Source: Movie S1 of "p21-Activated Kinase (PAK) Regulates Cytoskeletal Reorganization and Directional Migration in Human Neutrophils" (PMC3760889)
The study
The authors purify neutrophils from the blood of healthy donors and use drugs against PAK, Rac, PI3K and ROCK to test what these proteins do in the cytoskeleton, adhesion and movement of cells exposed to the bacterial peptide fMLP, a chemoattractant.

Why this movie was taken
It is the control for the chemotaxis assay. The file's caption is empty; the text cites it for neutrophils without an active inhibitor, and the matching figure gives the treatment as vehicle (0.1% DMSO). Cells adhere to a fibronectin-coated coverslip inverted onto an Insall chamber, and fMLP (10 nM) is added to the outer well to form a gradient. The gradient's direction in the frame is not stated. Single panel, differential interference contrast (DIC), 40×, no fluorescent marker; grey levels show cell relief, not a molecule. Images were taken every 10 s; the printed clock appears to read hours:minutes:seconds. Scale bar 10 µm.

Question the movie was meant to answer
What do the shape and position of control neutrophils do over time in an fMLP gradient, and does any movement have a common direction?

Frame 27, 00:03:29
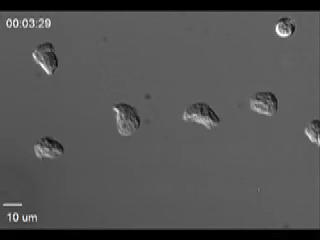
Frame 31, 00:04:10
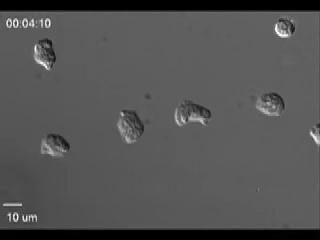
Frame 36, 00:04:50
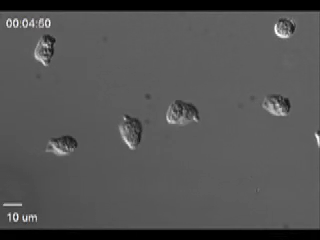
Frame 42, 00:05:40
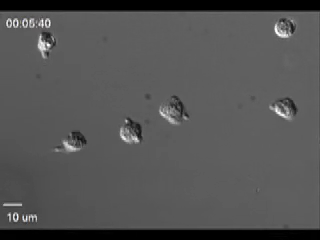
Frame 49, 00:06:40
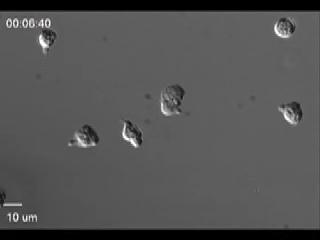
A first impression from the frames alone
The poorest-travelling polarised cell also keeps one rear for over five minutes, but pinned to the substrate, and swings its front around it. The remnant of the lost upper lobe can be followed as a hook (3:29), a knob (4:10-6:10), a knob with a fine thread (6:40-7:00) and a spike (8:00-9:10). From 6:40 to 9:10 its tip stays within about 3 µm of one place. Meanwhile the front points down, then down-right, right and up-right. Only after release at about 9:20 does the cell make a new tail at its lower side. This revises my summary, which said this cell rebuilds both ends while the good travellers keep one rear. The contrast is better described as a rear that slides (lower-left cell, former crescent) against one that sticks. Integrin-based attachment and myosin-driven release are established in crawling leukocytes. That the knob, thread and spike are one continuous structure, and that sticking limits travel, are inferences from few cells.

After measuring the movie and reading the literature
One neutrophil's tail stays put, then lets go
In a control movie, one of four tracked neutrophils kept its tail within about 3-4 micrometres of one spot for about 3.5 minutes while its body barely moved and turned; the movie cannot show that the tail was glued down, and slow tail release is already well known.

A neutrophil crawls by pushing out a front and pulling in a narrow rear, the uropod. The first reader proposed that one control cell travelled poorly because its rear was stuck for over five minutes while the front swung round it.

What this movie cannot show comes first. Attachment needs adhesion imaging; DIC gives only shape. The indirect test I could run, whether the rear lengthens as if held, was negative: rear-to-centroid length fell from about 18 px to 13.5-16.6 px in the still phase.

The structure is real. A hook at the upper rear becomes a knob, grows a thread at 6:40 and then a spike. It is the stillest of four tracked control rears: about 3 µm in its best windows, against 5.2-7.3 µm in the others' best windows. The axis turns by about 65° meanwhile.

The timing needs correcting. From frame 22 to 39 the rear slid about 13.7 µm, as far as the body. The still phase lasts about 3.6 min. The front is clearly up-right only from frame 69, after the rear has begun to let go at 65-66.

That sticking limits travel is weakly supported. The body was nearly still too, at 1.1-1.9 µm/min, and mask area had fallen. On release the cell ran at 7.6 µm/min, which favours sticking, but within a minute it was back to about 3. It was slowest of five cells in frames 27-69, yet third of five over frames 1-97. A weak front explains this at least as well. The sliding-against-sticking contrast is near-circular, since tip and body displacements nearly match.

In the PAK-inhibitor movie, one cell of six, chosen by eye, keeps a thick tail tip within about 3 µm for about 4 min. The paper reports more vinculin contact in such cells (Fig 3) and undetached uropods under a ROCK inhibitor, but not this control cell.

Failed tail release is well documented; the nearest paper is on filamin-A-null neutrophils, with others on infection and CD31. Turning an old front is known. What is left as new is one untreated example.

A neighbour's front came within 0-1.2 µm of the tip at frames 64-65, and the tip withdrew at 66. This is one event, with a new lobe already forming, so coincidence is the safer reading. More control collisions, with adhesion imaging, would decide it.

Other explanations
1. Weak or unstable front; the rear is still because the cell has stalled. For: body nearly still, no lengthening, area falls, slow again within a minute of release. Against: thread; axis turns about the tip; short burst on release. About 55% as the main cause of poor travel; compatible with a sticky rear.
2. Hook, knob and thread/spike are separate. For: thread extends beyond the knob at 48-49 and its tip shifts about 2-4 µm at 51-54. Against: a connected feature at one corner in every unique frame. About 20%, mainly for knob to spike.
3. Tail tip free in fluid. Not testable by DIC. About 15%.
4. Drift, duplicate frames or display artefact: not supported. Under 3%.
5. Neighbour contact triggered release: one event; contact itself is at the resolution limit (0-1.2 µm by threshold); the new lobe was already forming. About 8%.

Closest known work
NEAREST: PMC3808352 (opened). Filamin-A-null mouse neutrophils polarise but retract the tail poorly and move slowly; it also describes MLCK-inhibited neutrophils whose thin rear membrane stays tightly anchored and often elongates. Same kind of rear; differs in being a mutant or drug effect, with lengthening, which I did not find. Left as new: only that a similar still rear can be seen in one untreated human cell that turned about it without lengthening.
PMC9630475 (opened): infected human neutrophils with a uropod retraction defect and rear spikes resembling retraction fibres.
PMC10431918 (opened): CD31 promotes uropod detachment.
PMC4221698 (opened): Rab27 and uropod release; cites delayed release in Rab27a-deficient cells.
PMC8595366 (opened): polarised neutrophils steer the old front in U-turns.
PMC8058417 (opened): integrin-dependent T-cell rear adhesion.
PMC3760889 (source, opened).

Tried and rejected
First segmentation merged the touching cells and the clock text; replaced by core-seeded watershed. Indexing errors in checks fixed. First S2 tracker lost the tail after one frame; a local-texture tracker followed it. Farthest-point 'front' jumps at frames 63-67, not used for fine angles. Tip slip as a predictor of displacement: near-circular. Taut anchor: the lengthening test was negative. Contact: sensitive to threshold; at threshold 35 masks fragment. A second debris spot could not be measured. Wider contact counts failed because the mask splits touching cells.

